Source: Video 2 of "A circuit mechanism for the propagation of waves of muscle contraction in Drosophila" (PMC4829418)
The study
The authors examine the nerve cord circuits behind crawling in Drosophila larvae, combining calcium imaging, electron microscopy wiring maps, recordings and manipulation of neuron activity. One focus is the GDLs, interneurons present as a pair in each abdominal segment.

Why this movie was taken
To compare GDL activity with that of the aCC motor neurons. The central nervous system of a third-instar larva was isolated and imaged by spinning-disk confocal microscopy; such preparations produce motor patterns without muscles attached. Genotype: GDL-GAL4, eve-GAL4>20xUAS-GCaMP6m. The same calcium sensor is in GDLs and a subset of motor neurons, so colour does not separate the cell types. The paper describes focusing on the dorsomedial nerve cord, where aCC cell bodies and GDL dendrites lie in one focal plane. The image is pseudocoloured, apparently from blue (low signal) to red (high). A title card comes first, then a single panel. Playback is quad-speed; the methods give acquisition at 20 frames/s. No clock or scale bar is visible in the supplied frames, and anterior is not marked.

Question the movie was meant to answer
When is each cell type active in each segment, and how do their timings compare?

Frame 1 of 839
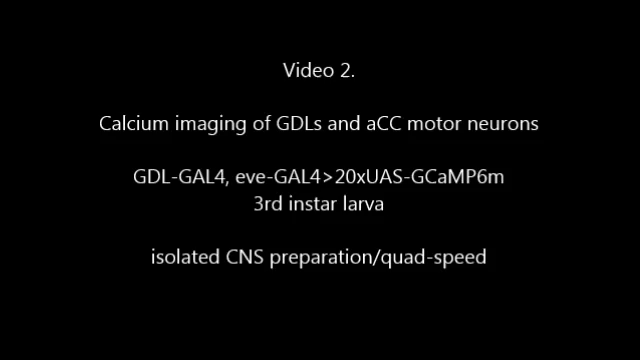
The system is the larval ventral nerve cord, a chain of repeated segments whose neurons drive crawling. In an intact larva, forward crawling comes from motor neurons firing segment after segment from tail to head, so that body-wall contraction travels as a wave; backward crawling reverses the order. Each abdominal hemisegment has one aCC, a glutamatergic motor neuron that excites a dorsal body-wall muscle, and one GDL, known from other work as a GABAergic interneuron that inhibits premotor excitatory cells. A wave needs both excitation to recruit the next segment and inhibition to keep that segment from firing too early, and GDLs are candidates for the second role.

Both cell types carry GCaMP6m, which brightens when calcium enters active neurons, so aCC cell bodies and GDL dendrites must be told apart by position and shape. Because the CNS is isolated, any wave must arise centrally, without movement or sensory feedback from the body. The test is whether GDLs in a segment activate before, with or after that segment's aCC.

The frame holds only the title card, confirming genotype, stage and preparation; no neuron is visible, so the cord's activity state is still unknown.

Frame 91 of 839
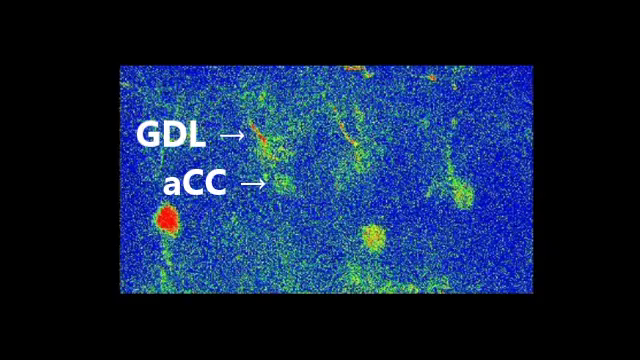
The cord's repeating units are now visible. The labelled GDL contributes a thin dendritic process with a diffuse arbor, and beside it sits the rounded cell body of the labelled aCC. A similar slanting process in the neighbouring position is probably the next segment's GDL, so the segments appear to follow one another along the long side of the field.

Calcium signal is uneven across these units. One cell body at the end of the row is at the top of the scale, two other cell bodies are intermediate, and the labelled aCC is the dimmest soma, low but distinct, while its GDL neighbour is brighter. The strongest cell may be a motor neuron firing in its segment, but it could equally express more GCaMP6m or have high resting calcium; its identity is not marked. For the same reason, the GDL–aCC difference does not yet mean that GDL fires first. Each cell must be compared with its own baseline before a wave or order can be claimed.

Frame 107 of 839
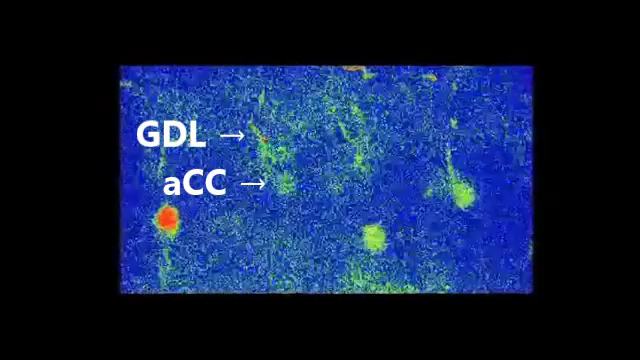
The cord is probably coming down from earlier activity rather than resting fully: no aCC or GDL shows a calcium rise and nothing passes from one segment to the next, but the thin processes are losing signal. The GDL process in the labelled segment falls to about half its starting level, and the similar process next to it falls by about a third, somewhat earlier. The process on the far side of the strongest cell fades over the same interval. Image smoothing also removes peak pixels from thin structures, but the cell bodies change far less and the labelled GDL first holds and then drops, so calcium clearing after a burst before the recording is a fair guess. I would not read a GDL sequence from it.

The labelled aCC stays low, slightly dimmer than at the start, and the two intermediate cell bodies hold nearly steady. The strongest cell dims only slightly and never goes through a rise and fall, which fits high resting calcium or strong GCaMP6m expression, possibly with a slow tail of decay. Because the GDL processes are still settling, they do not yet give a true baseline, and GDL–aCC order remains untested.

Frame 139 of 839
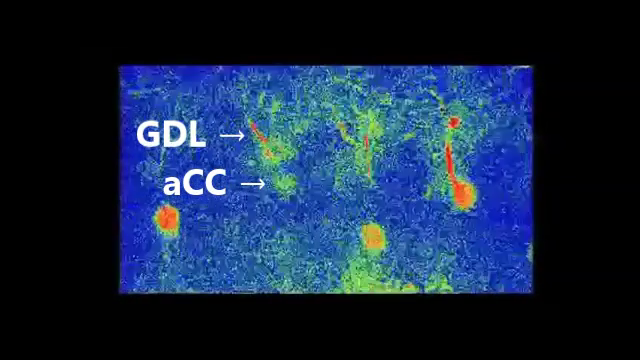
The cord has begun a motor burst, probably the start of a wave. The cell at the far end from the persistently bright one behaves like a motor neuron, though it is unlabelled: a spot in line with its neurite brightens early, then the neurite itself, then the cell body. Insect motor neurons receive input and start spikes along the neurite, while the cell body is large and mostly passive, so calcium there probably lags firing. If the spot instead belongs to that segment's GDL, it would mean GDL led.

Activity then appears in the middle segment. Its slanting, GDL-like process starts a few frames before an upright process and the cell body, which brighten late. This fits spread toward the labelled segment; without marked anterior, forward and backward waves cannot be distinguished.

The labelled GDL also brightens late, at about the same time as the middle cell body, while its aCC stays near baseline. GDL may therefore lead its own aCC, rising alongside the motor neuron one segment behind, but the aCC must still fire to confirm this. The persistently bright cell does not join in.

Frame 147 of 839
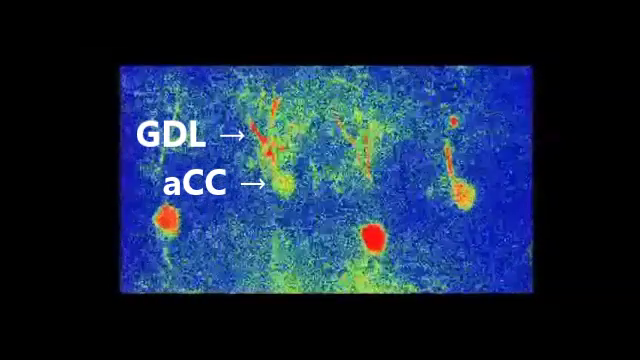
The burst is now clearly a travelling wave, and it is reaching the labelled segment. The motor neuron at the far end is clearing calcium, with its neurite and cell body both dimming. The middle cell body climbs to the top of the scale and stays there, so its true peak is hidden. Its rise follows that of the neurite aligned with it, supporting the idea that somatic calcium lags firing.

The labelled aCC brightens last, gradually and still only moderately, as a process leading to its cell body also lights up. Its GDL was already active while aCC sat near baseline, and now extends its signal through more of the arbor. GDL therefore appears to lead aCC within this segment, overlapping instead with motor activity in the middle one. That timing would suit inhibition that holds back premature recruitment ahead of the wave, though this is inferred. Somatic lag could exaggerate the lead, and the overlapping arbors may mix GDL and aCC signal. The persistently bright cell still shows no clear rise.

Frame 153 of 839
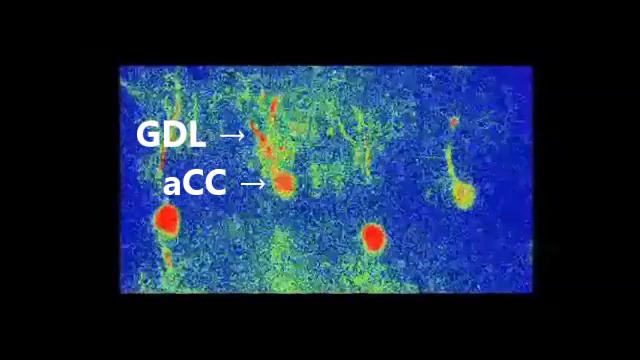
The wave has now recruited the labelled aCC and is moving into the segment beyond it. The aCC cell body climbs from moderate to near the top of the scale within a few frames, so this motor neuron is probably firing a burst that opens calcium channels. Its GDL was already high and stays high, with no new rise, so the GDL-first order in this segment now has the aCC rise it lacked. GDL passed half its rise about 8 frames before the aCC soma. Somatic lag inflates that lead, but the process entering the aCC soma also rose about 4 frames after GDL, so lag probably does not explain all of it.

Behind the front, the far-end neuron keeps clearing calcium, and the middle segment's processes fade while its cell body remains saturated, as a slowly emptying soma would.

The persistently bright cell now joins in: its soma rises to saturation and processes on both sides of it light up. Its high resting signal leaves the soma little room to show activity. Its processes begin their rise about 5 frames behind the aCC soma, close to the delay between the middle cell and aCC, so it fits the motor response of the next segment in the wave.

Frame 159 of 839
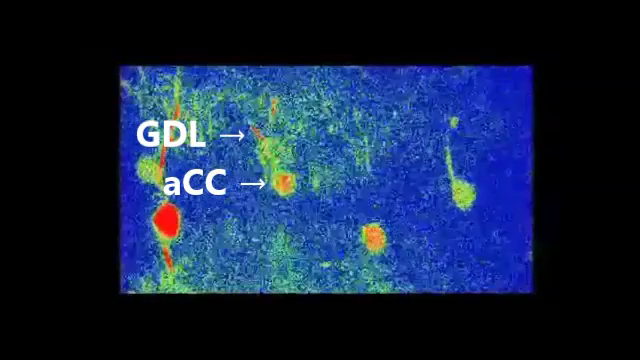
The wave has passed through the labelled segment and is now concentrated in the segment beyond it. The labelled aCC's rise was brief: its cell body peaks and is just starting to fall, so its burst has probably ended and calcium is being pumped out. Its GDL is further along: the arbor fades first, and the main process has lost about half its rise while aCC is still high. GDL therefore turns down before the aCC soma as well as up before it. Thin processes probably empty faster than a soma, so this alone does not show that GDL stops firing first.

Behind the front, the middle cell body finally drops out of saturation, and the far-end neuron and its spot dim further.

Ahead, the persistently bright cell stays saturated while its processes strengthen. A second, rounded patch lights up beside the end of one of them, a few frames after that process, roughly level with the labelled aCC. It could be that segment's aCC on the other side from the bright cell, lagging its neurite as other somata do, but it could also be a GDL arbor or another eve-positive neuron.

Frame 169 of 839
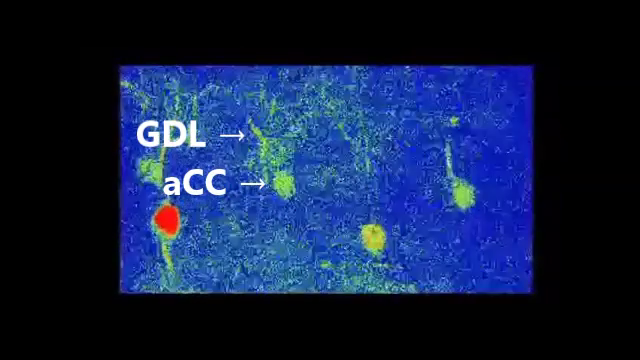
The cord is coming down from its wave: every visible segment is clearing calcium and no new neuron in the field is recruited. The wave has probably left the field or ended just beyond it, which cannot be told apart here.

In the labelled segment the GDL process and arbor fall first, and the aCC cell body follows about 4–5 frames later before both settle toward moderate levels. GDL therefore leads at offset as well as onset, but by less, and the far-end motor neuron shows a similar gap between its own neurite and soma. The offset lead may thus be only a difference between thin process and cell body. GDL's signal still overlaps much of its own motor neuron's burst, so any inhibition would too.

The last segment clears later, in wave order: the processes of the persistently bright cell are still strong when aCC is falling, then fade while its soma stays saturated. Thin neurites probably empty faster because they have more membrane, hence more calcium pumps, per volume. The middle cell body's slow decline agrees.

The rounded patch beside those processes reaches only a moderate level and fades with them, so its identification as that segment's aCC remains unproven.

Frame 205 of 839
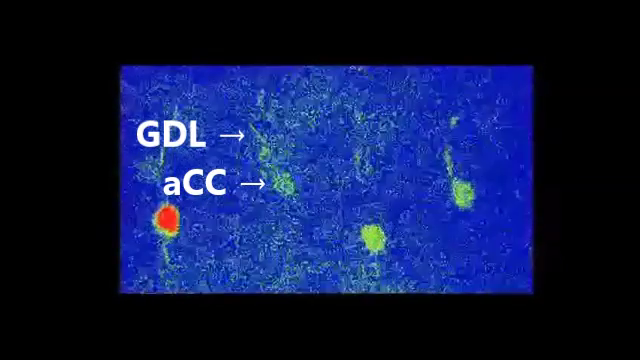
The cord is resetting between waves: no neuron starts a new burst, and calcium continues to clear from cells the wave recruited. The labelled aCC falls from a moderate level to its low resting level, close to where it began. Its GDL process and arbor fade over the same period, with no clear order in this tail. Pumps and exchangers are probably removing calcium, although GCaMP6m's own decay may stretch the tail.

The middle cell body drains slowly to its intermediate pre-wave level, while the far-end one changes little. These plateaus probably reflect resting calcium or sensor expression rather than continued firing. The persistently bright soma remains near the top of the scale, but its processes fade, so its soma signal alone says little about ongoing activity.

The patch beside it sinks almost to background, losing its rise about as quickly as the labelled aCC soma. Its signal was therefore transient and wave-related. That pace fits a dim or slightly out-of-focus aCC soma, but a GDL arbor could clear as fast.

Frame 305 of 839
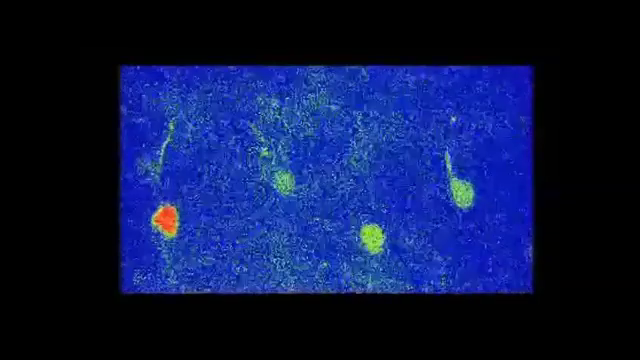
The cord is in a quiet interval between waves: no aCC, GDL or other visible neuron starts a burst, and no activity passes between segments. The labelled aCC holds a low plateau and its GDL process stays just above background, with only flicker. This gives both cells a steadier post-wave baseline, and neither shows a spontaneous event without the other. The central rhythm is therefore episodic here, probably because excitation must build up again, or inhibition wane, before another wave can start.

The middle and far-end cell bodies hold their intermediate levels, supporting resting calcium or sensor expression rather than a lingering burst. The persistently bright soma eases slightly from saturation and then holds, consistent with slow calcium clearance from a large cell body onto a high baseline.

With the labels removed, that segment's thin process is seen whole and runs down to the dim patch, so its apparent extension is not activation. The patch is diffuse at rest and could be an arbor or a soma slightly out of focus. In this study's companion recording with the same eve driver, motor neuron somata lie in left–right pairs whose partners differ strongly in brightness; the patch sits about where the bright cell's partner would be.

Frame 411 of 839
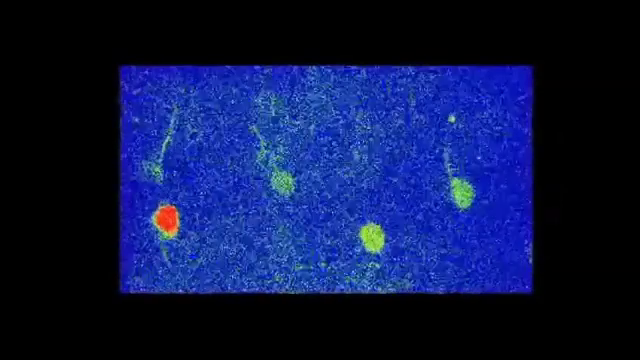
The cord stays in its quiet interval: no aCC or GDL starts a burst, and no calcium rise passes between segments. The labelled aCC and its GDL process remain near background, with at most a slight fading of the aCC soma. The far-end spot that brightened early in the last burst flickers, but its neurite and cell body do not follow, so nothing shows a wave starting there. The faint brightening of the arbor and lower process near the persistently bright cell is also too small to call activity.

That bright soma now holds at the top of the scale instead of continuing to ease, so high resting calcium or strong GCaMP6m expression explains it better than the slow clearance I suggested last time. The middle soma is equally steady.

This long pause suggests that, without body feedback, the isolated circuit starts waves only intermittently. Waning inhibition or slow rebuilding of excitability could set the interval, but calcium signals alone cannot distinguish them.

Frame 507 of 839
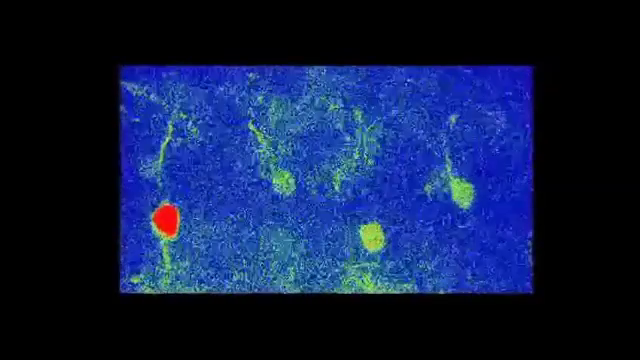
The cord leaves its quiet interval, but activity appears at separate ends of the row rather than passing through every segment as before. The far-end spot peaks first, near frame 463, and its neurite brightens weakly, with a small side process appearing beside the soma, yet the soma barely changes. This looks like local input or weak firing that fails to recruit a full motor burst.

The persistently bright cell then responds much more strongly, about 30 frames later: processes on both sides light up briefly and its soma returns to saturation, showing again that it is active above its high resting level. A thin process running along the cord on its far side is also active, so other labelled neurons take part. The patch beside the bright cell and the labelled aCC stay near baseline throughout, and the gap is roughly twice the time the earlier wave took to cross, so this was not the same kind of wave.

As those processes fade, an arbor in the middle segment brightens faintly and the labelled GDL process rises for a few frames to about twice the strongest flicker of the quiet interval. GDL can thus be active without a detectable rise in its own aCC. This could be the start of a wave in the reverse direction, but independent local bursts remain equally possible until the motor neurons follow in order.

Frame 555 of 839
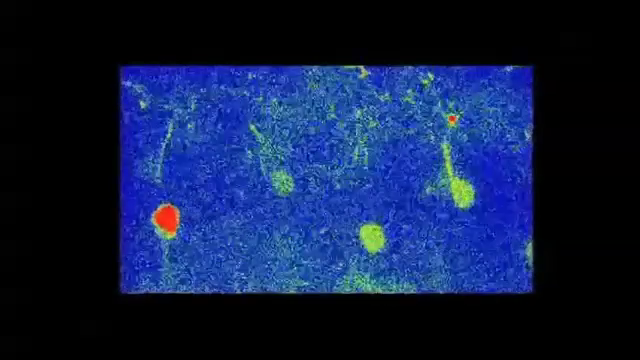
The cord is probably starting a second wave at the same end as the first. The far-end spot holds an intermediate level for some time and then jumps to the top of the scale, and the neurite in line with it strengthens along its length, while the cell body barely changes. This repeats the first burst's opening sequence, consistent with input or spikes raising calcium in the neurite before the large soma, although a GDL spot leading its motor neuron would look the same. A cell or process at the field edge just beyond this segment also brightens, so activity may be arriving from outside the field.

The middle arbor and the labelled GDL process fade instead of recruiting their segments, so the reverse wave I raised last time is not supported; that activity was weak and local. The persistently bright cell's processes also fade. The labelled aCC stays near baseline with its GDL not yet rising, giving a clean starting point for testing their order again.

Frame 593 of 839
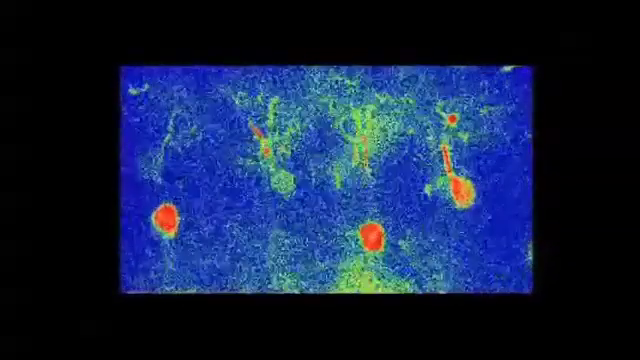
The second wave has now taken hold and is spreading from the far end as the first did. The cell or process at the field edge beyond the far-end segment peaks first, near frame 567, and has cleared by the time the middle segment fires, so the wave probably arrived from outside the field. In the far-end motor neuron the spot was already saturated, the neurite waits at an intermediate level and then strengthens, and calcium fills the soma from the neurite side. That gradient is direct support for somatic signal lagging activity in the neurite. The middle segment joins abruptly: its arbor and cell body rise almost together, and the soma saturates within a few frames, so somatic lag is not equally obvious in every cell.

The labelled GDL process strengthens modestly, then climbs to the top of the scale along two stretches as its arbor spreads, while its aCC soma stays near baseline. GDL thus again rises with motor activity in the middle segment, within a frame or two of that soma, and ahead of its own aCC, although aCC must still fire and aCC neurites may contribute to the arbor signal. The segment beyond is not yet recruited: its thin process stays faint, and the saturated soma is uninformative.

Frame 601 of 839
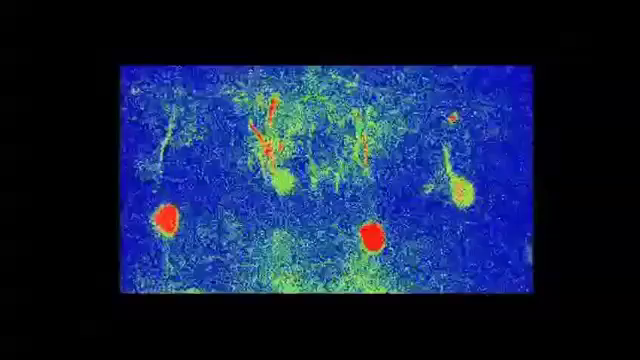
The second wave is recruiting the labelled segment while the far-end motor neuron switches off, the same order as the first wave. The aCC soma rises last, gradually and then more clearly to a moderate level, after the process entering it lights up from the bright junction down. The GDL-associated signal was already high and now spreads into an upright branch, which saturates shortly before or alongside the soma's rise.

That layout calls for caution about my last note: the slanting stretch and junction are continuous with the process entering aCC, so some of the early signal I gave to GDL may be aCC's own neurite. Against that, the slanting stretch passed half its rise about 5 frames before the process entering aCC and about 10 before the soma. GDL leading aCC remains likely, but by an uncertain margin.

Behind the front, the far-end neurite loses calcium faster than its soma, as a higher membrane-to-volume ratio would predict. The middle arbor fades, though one thin process and the soma stay saturated. Ahead, the next segment's thin process strengthens modestly, perhaps the wave's early arrival.

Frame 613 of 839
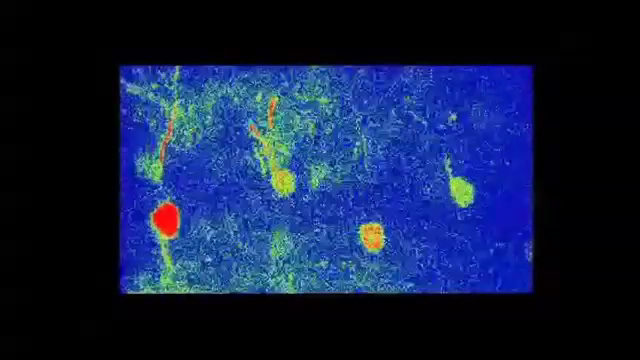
The second wave now peaks in the labelled aCC and moves into the segment beyond. Calcium fills the aCC soma from the side where its neurite enters, as in the far-end neuron earlier; the soma climbs to a high level and then just begins to fall. Somatic lag therefore affects aCC too, so the apparent GDL lead must be partly discounted.

The lower slanting process and junction fade as aCC passes its peak, while the upright branch stays near saturation. They probably belong to separate cells or compartments, but this does not settle which is GDL.

Behind the front, the middle segment's thin process and arbor clear almost completely while its soma only leaves saturation, and the far-end neuron dims further.

Ahead, the thin process strengthens around aCC's peak and then saturates along a stretch, as a process below the bright soma lights up; the neighbouring arbor follows. If that upper process is GDL, this would again place GDL activity alongside motor activity one segment behind it.

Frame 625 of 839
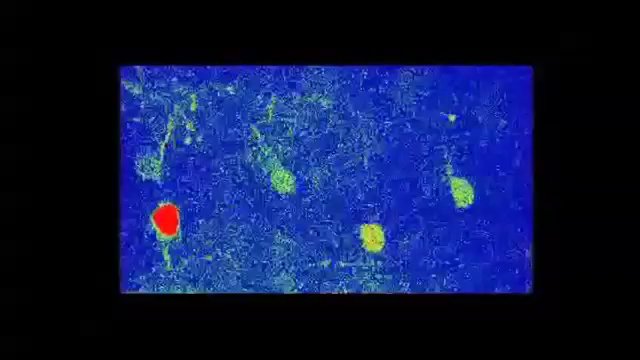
The second wave is finishing, with the cord clearing calcium in the order it was recruited and no new neuron firing. In the labelled segment, the upright branch and the upper slanting process leave saturation almost together and are nearly at their resting level while the aCC soma is still falling from high to moderate. Their shared decline weakens my earlier argument that they belong to separate cells. They pass half of their fall about 3–4 frames before the aCC soma, as in the first wave. The process entering aCC falls in between, so this could reflect slow emptying of the soma as much as GDL switching off first.

The segment beyond lags. Its thin process stays saturated as aCC falls, its lower process peaks briefly, and its arbor fades to a few small spots that may be denser dendritic swellings; both processes and the patch beside them then clear nearly together. The delay supports travel between segments rather than a synchronous shutdown, although GCaMP6m decay blurs its size.

The middle soma still drains slowly after its neurites emptied, and the far-end soma eases toward its resting-like level. The bright soma's saturation continues to hide its own offset, so its processes remain the better guide.

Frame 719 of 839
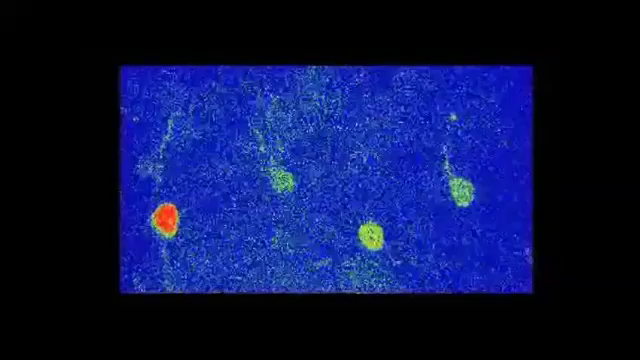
The cord is resetting after its second wave: no aCC or GDL starts a burst, no activity passes between segments, and calcium drains everywhere. Clearance again depends on compartment. Beside the bright cell's segment, the small dendritic spots vanish first, its lower process fades soon after, and its thin upper process weakens more gradually. The somata ease slowest. This fits faster extrusion where membrane is large relative to volume, with GCaMP6m's own decay stretching every tail.

The labelled aCC soma slips from moderate to a low but distinct level, and its slanting process and arbor settle into flicker, so this phase adds nothing on GDL–aCC order.

The bright soma now leaves saturation gradually, so my earlier preference for high resting calcium over slow clearance was too one-sided: wave calcium probably decays on top of a high baseline. The middle and far-end somata dim slightly too, so modest bleaching could contribute.

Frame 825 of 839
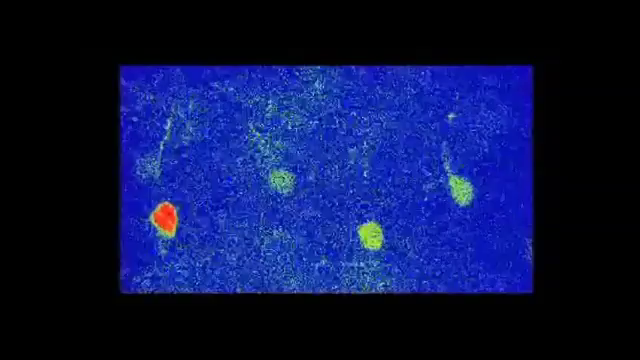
The cord is back in a quiet interval after its second wave: no aCC, GDL or other visible neuron starts a burst, and no calcium rise passes between segments. The labelled aCC soma holds a low plateau, while its slanting process and arbor only flicker. The middle soma rests exactly where it did in the first quiet interval, but the far-end and aCC somata and the thin neurites rest slightly lower, so any bleaching or focus drift is small and uneven. The bright soma stays near the top of the scale without easing further, so most of its remaining signal is probably baseline.

Both visible waves thus ran in the same direction, separated by silence, with GDL-associated signal rising before the local aCC and alongside motor activity one segment behind. Other work describes a route: excitatory A27h neurons activate GDL in the next anterior segment, and GDL inhibits A27h in its own segment (PMC5907184). That fits if these waves run forward. Anterior is unmarked here, but waves labelled forward in the study's companion A27h–aCC recording cross the field in the same sense, so forward is probable if the cords were mounted alike. Somatic lag and overlapping neurites leave the true lead uncertain.

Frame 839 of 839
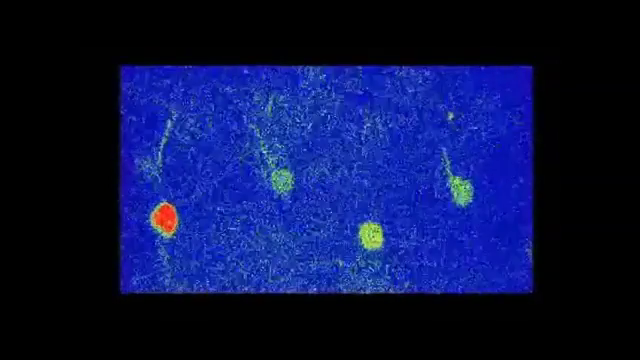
The cord ends the movie still quiet: no aCC, GDL or other visible neuron starts a burst, and no calcium rise passes between segments. The labelled aCC soma holds its low plateau, the middle and far-end somata keep their intermediate levels, and the bright soma stays saturated, so these levels probably reflect each cell's baseline calcium and sensor expression.

The slanting process beside aCC stands out as a continuous thread only at the very end, but the thin neurites in the neighbouring and far-end segments sharpen at the same moment without any soma following, so this is probably image rendering rather than a new GDL rise. The thread runs right up to the aCC soma even at rest, which strengthens the earlier caution that part of the early signal assigned to GDL may come from aCC's own neurite. GDL leading its local aCC remains the likelier reading, by an uncertain margin.

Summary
The isolated nerve cord generates travelling motor waves without muscles or sensory feedback. Excitation recruits motor neurons segment by segment, while GABAergic GDLs are thought to delay recruitment ahead of the front (PMC5907184). Two waves cross the field in the same direction; without a clock, I give times as movie frames. In the first, half-rise falls at about 135 in the far-end soma, 139 in the middle soma, 146 in the labelled aCC and 151 in the processes of the segment beyond. Calcium clears by about 205, and a long quiet interval follows. Between about 451 and 507, the far-end neurite and then the bright cell become active without recruiting the labelled aCC. The second wave appears at the field edge and far-end spot from about 550, then reaches the far-end soma at 583, the middle soma at 590, aCC at 601 and the segment beyond at 608–610, so it travels more slowly. The cord resets by 719 and stays quiet to 839. GDL-associated signal rises before local aCC both times. Neurites clear faster than somata, probably because they have more membrane per volume.

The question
The movie answers this partly. In the labelled segment, GDL-associated signal passes half its rise about 8 frames before the aCC soma in the first wave (138, 146) and 10 in the second (591, 601), within one or two frames of the middle soma (139, 590). GDL therefore rises with motor activity one segment behind. A GDL-like process in the middle segment also precedes that segment's soma, by about 4 and 2 frames. GDL falls before the aCC soma too, by 4–5 frames, but the far-end neuron shows a similar neurite–soma gap, so offset order is not informative. The process entering aCC rises 4–5 frames before its soma yet 4–5 after GDL, so somatic lag probably explains only part of the lead, although overlapping neurites leave its size uncertain. Other segments are unlabelled and anterior is unmarked; the waves are probably forward, because forward waves in the companion A27h–aCC recording cross the field the same way. Two waves are too few for statistics.

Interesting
1. Calcium enters some motor neuron somata from the neurite side (far-end cell, 583–593; aCC, 605–609), and neurites empty first. Somatic GCaMP may therefore report firing late. I am fairly confident of the gradient, less so of its cause. Paired patch recording with imaging of neurite and soma, or voltage imaging, would measure the lag.

2. Near 463 the far-end neurite, and near 495 the bright cell's processes, become active without recruiting the labelled aCC; its GDL then rises briefly (505) on its own. Inhibition may confine local excitation, or these may be unrelated events. I have low confidence, from one episode. Silencing GDLs while imaging more segments would test whether such events then spread.

3. One soma has persistently high signal, yet it and its processes still respond during waves, 5–9 frames after the labelled aCC, as the next segment's motor neuron should. It may have high resting calcium, strong expression, or a different eve-positive identity such as RP2. The dim patch beside it could be its partner aCC from the other side. I am confident that it responds, but not of the reason. A co-expressed calcium-insensitive fluorophore and subtype markers would separate these possibilities.

